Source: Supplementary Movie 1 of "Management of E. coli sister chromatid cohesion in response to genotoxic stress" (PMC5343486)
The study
The authors treat Escherichia coli with DNA-damaging drugs, mainly mitomycin C (MMC, which crosslinks DNA and leads to double-strand breaks), and examine how the two copies of a replicated chromosome region are positioned relative to each other, and what the SOS-induced protein RecN does in this.

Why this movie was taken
It follows one chromosome locus in living wild-type cells exposed to MMC; a companion movie shows a recN mutant. A fluorescent ParB fusion (described as ParB-pMT1-YFP) binds a parS site inserted at the ori-3 locus, 450 kb from the replication origin, so each bright focus marks one copy of the locus, or several copies too close to resolve. Cells lie on an agarose pad containing 10 µg/ml MMC, at 30 °C. Single greyscale panel, small crop, spinning-disk confocal, 100x. One picture every 3 min for 2 h (41 frames); according to the related figure, imaging starts about 5 min after first contact with MMC. No printed clock or scale bar.

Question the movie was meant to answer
How do the number and position of the foci of this locus behave over time in wild-type cells exposed to MMC?

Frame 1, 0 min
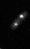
This is a single E. coli cell whose chromosome has been tagged at one place. ParB-YFP binds the parS site at ori-3 and spreads onto flanking DNA, so each copy of the locus gathers enough protein to form a focus, while unbound ParB fills the cytoplasm and faintly outlines the rod. Normally a fork leaving the origin copies this locus, the two sisters stay together for some minutes, probably interlinked until topoisomerase IV frees them, and they then move into opposite cell halves.

MMC crosslinks the DNA strands and blocks forks, and processing can leave double-strand breaks. RecA filaments on single-stranded DNA then trigger the SOS response, which induces RecN and the division inhibitor SulA. The movie asks whether separated sisters stay apart or are brought back together, as repair from an intact sister would favour.

About 5 min into exposure, the locus is already duplicated and segregated: two distinct foci lie along the long axis, one toward each end of the hazy rod. This separation probably predates any substantial SOS response. One focus is clearly brighter, which could mean unresolved sister copies, more bound ParB or simply better focus; one frame cannot decide. The cell therefore holds at least two copies of ori-3.

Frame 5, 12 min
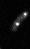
The two sister copies of ori-3 remain apart and mobile, with no lasting merger. They come closest at 6 min, then sit farther apart at 9 and 12 min, when one lies near its cell pole and the other about a third of the way along the cell from the opposite pole. Each also shifts across the cell's width. Such back-and-forth movement suits a locus jiggling within the nucleoid on an elastic DNA tether, so the brief approach is not evidence of repair-driven pairing, nor is the wider gap clearly active segregation.

The pole-side focus dims and smears at 9 min, then is compact and bright again at 12 min, while its sister has become at least as bright. The earlier brightness difference therefore probably reflected depth in the thin confocal section more than copy number.

At about 17 min of MMC exposure, crosslinks may already be blocking forks and SOS induction may be starting, but newly made RecN has probably had little time to accumulate. The rod has lengthened by somewhat under a tenth, so the cell is still growing.

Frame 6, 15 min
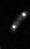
The two ori-3 sisters move farther apart, so about 20 min of MMC exposure has not yet drawn them together. Nearly all of the change comes from the copy that had lain about a third of the way along the cell, which travels toward its own pole by roughly a seventh of the cell's length in 3 min while also shifting across the width. Its sister shifts only slightly inward and across the width. The two copies now sit almost symmetrically, one near each pole. The rod has lengthened by only about 5%, whereas their spacing has grown by almost 30%, so growth cannot account for the separation.

Together with the widening since 6 min, this suggests that the two copies are not held together at this locus. The moving copy may be relaxing back to its usual place in its own half of the nucleoid, or the last links between the sister chromosomes may be releasing; one such step cannot distinguish these. The far sister's focus looks broader, but focus depth or motion could explain that as well as an unresolved extra copy.

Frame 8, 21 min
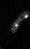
The two ori-3 sisters drift back toward each other but remain distinct, each in its own cell half. Their spacing falls by just under a fifth over 6 min. The copy that had travelled poleward by 15 min accounts for most of this: it first shifts across the cell's width, then moves inward between 18 and 21 min, leaving a longer stretch of cytoplasm behind it. Its sister mainly crosses the width and stays near the opposite pole.

This partial reversal weakens the idea that the 15 min step marked release of the last sister links; tethered motion within the nucleoid explains both moves. At about 26 min of MMC, SOS proteins including RecN may be accumulating, so this could be the start of sister approach, but the wider swings seen earlier make that premature.

Both foci soften together at 18 min, probably a focus shift, and the broader one is narrower at 21 min, so it gives no evidence of an extra copy. The rod may have lengthened slightly, with no sign of division.

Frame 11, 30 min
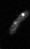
The two ori-3 sisters make another wide swing, apart and then back, without merging. Their spacing barely changes at first, widens by about a quarter at 27 min as the fainter copy moves toward its pole, then falls by about a third by 30 min. That last step is mostly the fainter copy returning inward to about two-fifths of the way along the cell, still in its own half, while its sister crosses to the same flank near the opposite pole.

Such a rapid reversal still fits tethered motion within a flexible nucleoid. At about 35 min of MMC exposure, RecN has probably begun to accumulate, so the approach could also be the start of sister re-pairing; only sustained proximity would favour that.

The fainter focus is stretched at 24 min and stays dim, whereas its sister brightens. Depth or motion could explain this, as could ParB redistribution or unresolved copies, so the copy number remains at least two. The rod appears slightly longer, with no sign of division, too early to credit SulA.

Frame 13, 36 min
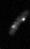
The two ori-3 sisters do not continue the approach seen at 30 min, so that approach was not the start of lasting re-pairing. Their spacing widens by about a tenth by 33 min and then holds. In the next 3 min both copies travel the same way along the cell, each by roughly a tenth of its length: the copy near one pole moves inward and crosses to the other flank, while its sister, already in its own half, moves farther from mid-cell toward its pole. They end almost symmetrically placed near the quarter positions. Because the poles barely shift, the DNA is moving within the cell, possibly as a shared slide of the nucleoid, though two coincident tethered movements would look similar.

The foci exchange brightness at 33 min and back again by 36 min. Such rapid reversals favour changing depth over changing copy number, and at least two copies remain. After about 41 min of MMC, RecN is probably present, but no sustained sister approach is visible at this locus.

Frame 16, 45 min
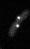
The two ori-3 sisters approach twice but do not stay together. Their spacing falls by over a quarter by 39 min, mainly because the copy nearer one quarter position moves inward, rebounds beyond its starting value at 42 min, then drops by more than a third by 45 min. The final step differs from most earlier swings: both copies move toward mid-cell, from opposite halves, ending on opposite flanks. The rod meanwhile lengthens by only about 7%, which would if anything spread the copies, so the DNA is moving within it.

These opposing movements do not extend the shared slide suggested at 36 min. At about 50 min of MMC, inward movement of both sisters could reflect nucleoid compaction or RecN-assisted sister approach, as the study proposes, but the rebound at 42 min shows that tethered motion still suffices. Sustained closeness is the test.

One focus dims at 42 min and is bright and compact again by 45 min, again favouring changing depth over copy number. At least two copies remain.

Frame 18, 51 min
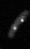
The two ori-3 sisters come into near-contact at 48 min and are apart again by 51 min, their closest meeting so far. At 48 min two touching foci, still resolvable as two peaks, lie on the same side of mid-cell, less than a tenth of the cell's length apart. The simplest reading is that one copy crossed mid-cell to reach a sister that barely moved lengthwise. By 51 min one copy is back in the other half and the spacing, about a third of the cell's length, exceeds that at 45 min.

The approach at 45 min therefore continued into an encounter, but not lasting cohesion. With RecN probably present after some 53 min of MMC, this could be a brief repair-linked pairing. Chance collision of mobile loci remains possible, as does a doublet of newly resolved copies with the other copy out of focus. Whichever copy returned moved over a quarter of the cell's length in 3 min, so any link at this locus was readily reversible.

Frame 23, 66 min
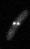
The two ori-3 sisters now draw together steadily, the first sustained approach in this cell. Their spacing shrinks at every step from 51 to 63 min, from about a third of the cell's length to about a tenth, and opens only slightly by 66 min. They start about equally far from mid-cell, and they do not move in step: one copy comes inward first, almost reaching mid-cell by 57 min, while its sister holds about a third of the way along the cell and moves in only from 60 min. By 66 min they lie near mid-cell, mostly side by side across its width, still two resolvable foci.

Four consecutive inward steps without a large rebound make random tethered motion less convincing than before. At about 71 min of MMC, RecN-assisted regression of segregated sisters, which the study proposes, probably contributes. Nucleoid compaction could also bring the loci to mid-cell, but it is not a RecN-free alternative: after MMC it failed in a recN mutant (PMC10165496). RecA pairing is another candidate, since after a single induced break segregated sister loci move to mid-cell and colocalize (PMC8443446). This cell alone cannot separate them.

One focus is faint and diffuse at 63 min but bright again at 66 min, so depth explains this better than loss. The rod has lengthened by roughly a tenth without evident division, compatible with SulA inhibition.

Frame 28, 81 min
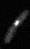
The two ori-3 sisters now stay together, passing the test of sustained closeness that the earlier encounters failed. By 69 min their ParB-YFP signals fuse into one lobed focus near mid-cell, which is elongated at 72 min and more compact at 75 min. Two foci reappear at 78 min, only about a tenth of the cell's length apart, and coalesce again by 81 min. The sisters are therefore kept close without being locked. The fused focus carries about as much ParB-YFP signal as the two separated foci did together, so it most likely holds both copies at a spacing below optical resolution. From 78 min the pair also drifts away from mid-cell, by almost a tenth of the length at 81 min.

At about 86 min of MMC, this persistence favours RecN-assisted sister regression, in which this SMC-like protein would help keep damaged DNA near a repair template. Nucleoid compaction could still contribute. One focus is larger at 78 min, but the total signal has not risen, so depth or uneven ParB loading explains this better than an extra copy.

The rod is a little over a tenth longer with no visible division, so the sisters stay close while the cell grows, consistent with SulA inhibition.

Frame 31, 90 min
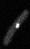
The two ori-3 sisters remain a close but flexible pair, now about 27 min after first coming within roughly a tenth of the cell's length of each other. Their shared ParB-YFP focus stretches across the cell's width with two lobes at 84 min, splits into two clear foci at 87 min, still only about a tenth of the length apart, and merges again by 90 min. The pair sits about a tenth of the length from mid-cell at 84 min, then drifts part of the way back by 90 min. The sisters therefore rearrange around each other and move along the cell without escaping. This suits loose tethering or confinement better than tight locking at this locus.

At 87 min the foci are similar in peak brightness, which weakens the hint of an extra copy at 78 min, though unresolved copies remain possible.

After about 95 min of MMC, RecN-assisted sister cohesion remains a good explanation; nucleoid compaction is untested without a DNA label. The rod lengthens further, by somewhat under a tenth, without visible division, so the sisters stay close despite continued growth, as expected if SulA is blocking division.

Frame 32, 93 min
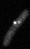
The two ori-3 sisters separate again into two foci but stay a close pair, now about half an hour after they first came this near. Their spacing is only about a tenth of the cell's length, matching the earlier openings at 78 and 87 min, and they lie obliquely, one at a flank and the other nearer the rod's central axis and farther along it. The pair's centre also shifts by roughly a twentieth of the length, back toward the pole it had drifted toward at 84 min, so both copies are again clearly in that half of the rod. With the poles barely moving, the sisters have shifted within the cell. Staying close while shifting together favours a shared tether or domain over independent confinement at mid-cell, although one 3-min step is weak evidence.

After about 98 min of MMC, loose RecN-assisted cohesion remains plausible; nucleoid compaction may act with it, since after MMC it too depends on RecN (PMC10165496). One focus is much fainter and broader than its sister; depth or uneven ParB loading probably explains this, and the cell still contains at least two copies.

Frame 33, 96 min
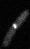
The two ori-3 sisters close up again and return together to mid-cell, by roughly a tenth of the cell's length in 3 min, ending a stay of about 15 min on one side of it. Both copies must have moved back in the same direction, the fainter one farther. Their ParB-YFP signals now join in one elongated focus, set obliquely across the rod, with lobes only about a twentieth of the cell's length apart. No separate focus remains elsewhere in the cell, so this is most simply the pair rather than one sister with the other lost from view.

Moving out and back as a pair suits a loose link between sisters, while the return to mid-cell also gives weight to confinement in a central nucleoid; both may act. At about 101 min of MMC, RecN-assisted cohesion remains plausible. Both lobes are bright, which supports depth as the cause of the earlier dim sister. The rod barely changes and shows no division.

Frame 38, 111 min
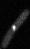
The two ori-3 sisters stay paired and become harder to tell apart, now almost 50 min after they first drew this close. They are still two lobes across the cell's width at 99 min and two distinct foci at 102 min, only about 7% of the cell's length apart. They then merge, forming one compact focus at 108 min and a slightly elongated one, without separate peaks, at 111 min. Three successive merged frames and no distant focus suggest tighter proximity. Overlap in depth remains possible, but a sister lost from focus is less likely, because the merged focus is far brighter in total than a typical single copy was.

Another joint excursion off-centre, by somewhat under a tenth of the length at 99 and 102 min, is reversed by 105 min. Sisters thus rearrange and travel together while returning to mid-cell, fitting a loose link within a confined nucleoid. After about 116 min of MMC, RecN-assisted cohesion remains plausible, with nucleoid compaction untested.

The rod lengthens by about 6%, undivided, and never shows more than two foci; blocked forks may limit new ori-3 copies, but unresolved ones could be hidden.

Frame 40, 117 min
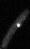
The two ori-3 sisters briefly open and close again while travelling together, still a pair about 54 min after first drawing close. The merged focus resolves into two at 114 min, only about a tenth of the cell's length apart, then becomes a single round, very bright focus at 117 min. The reopening makes it less likely that the preceding merged frames hid a sister lost from focus. Each separate focus is dimmer than the merged ones, as expected if ParB-YFP from both copies overlaps, though depth also affects brightness.

The pair's centre shifts from mid-cell by nearly a tenth of the length by 114 min and remains there at 117 min, while crossing from one flank toward the other. This shared movement favours a loose sister link within a mobile nucleoid over strict mid-cell confinement. After about 122 min of MMC, RecN-assisted cohesion remains plausible; nucleoid compaction is still untested. The visible rod remains undivided, but one pole has now grown to the edge of the picture, so further lengthening can no longer be judged.

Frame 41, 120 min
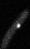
The two ori-3 sisters most likely end the movie still paired, about 57 min after first drawing close. Their ParB-YFP signal remains one bright focus, now slightly elongated rather than round, which suggests a small rearrangement of two unresolved copies, although depth or motion could produce the same shape. No distant second focus appears. The pair barely moves along the cell and stays at least a tenth of its length from mid-cell, close to one flank; the far pole now runs to the picture's edge, so the offset may be larger. This third successive off-centre frame supports a linked pair that can settle away from mid-cell.

Over the whole movie, this cell began with separated, mobile sisters and brought them back together after roughly an hour of MMC, then kept them close but able to part briefly. That fits RecN-assisted regression, which would keep an intact template near damaged DNA, but RecN's role needs the recN mutant comparison, and nucleoid compaction a DNA label. The visible part of the rod, now at least twice its starting length, shows no division after about 125 min of MMC, consistent with SulA inhibition.

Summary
ParB-YFP marks each copy of ori-3, so focus spacing reports how far apart the sister loci sit. MMC damage blocks forks and induces SOS, including RecN. This cell began with the locus already copied and segregated (0 min). For about 50 min the sisters moved independently, with wide reversals (15, 27, 42 min) and one near-contact at 48 min that was undone by 51 min; tethered motion of DNA in the nucleoid explains this phase. From 51 to 63 min they converged steadily, then stayed close until 120 min, alternating between one merged focus and two nearby ones and sometimes shifting together. The link or confinement was therefore loose. The rod grew steadily to about twice its starting length by 108 min without visible division, as expected if SulA blocks division; after that one pole reaches the picture's edge. RecN-assisted regression, bringing damaged DNA near an intact template, is a plausible cause, but RecN was not observed. Nucleoid compaction after MMC itself requires RecN (PMC10165496), so the two may be linked.

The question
For this cell the answer is clear; for wild-type cells generally it is partial. Two separated foci (0–45 min) converge (51–63 min), then remain a close pair, at mid-cell (66–75, 96, 105–111 min) or up to about a tenth of the length to one side (78–93, 99–102, 114–120 min). They are resolved at 66, 78, 87, 93, 102 and 114 min, and appear merged at 75, 81, 90, 108 and 117–120 min. Never more than two foci appear. A single focus means unresolved proximity, not loss of a copy: its total signal stays close to that of the two separated foci together. Absolute spacing more than halves between 0 and 66 min, so cell growth does not create the effect. In the companion recN mutant cell the foci also approach briefly, but part again and end over half a cell length apart. That supports a role for RecN, yet it is one cell per strain. RecA pairing could also act: after a single induced break, segregated sister loci moved to mid-cell and colocalized in about 9 min (PMC8443446). Many cells are needed.

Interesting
First, the close pair keeps changing orientation: across the cell's width at 66, 84 and 102 min, mainly along its axis at 78, 87 and 114 min, oblique at 93 min. The sisters probably turn around each other on a loose link instead of holding a fixed side-by-side arrangement. Confidence is moderate for the pattern, low for the cause; 3D imaging with a DNA label would test it.

Second, the pair leaves mid-cell repeatedly, always toward the same pole, while the rod's other end accounts for nearly all the visible extension. It returns to mid-cell at 96 and 105–111 min, so it is not simply left behind by growth. The nucleoid may track the centre of the growing cell only loosely. Confidence is low, since cell movement could contribute and the far pole reaches the picture's edge at the end; pole-age and nucleoid markers in many cells would help.

Third, no third focus appears, and total focus signal does not clearly rise, despite a doubling of length. Blocked forks may limit new copies, since high MMC doses almost completely inhibit DNA synthesis (PMC10165496), or extra copies may be hidden in merged foci. Confidence is moderate for the observation, low for the cause; marker-frequency sequencing and z-stacks could measure copy number, with untreated cells as controls.

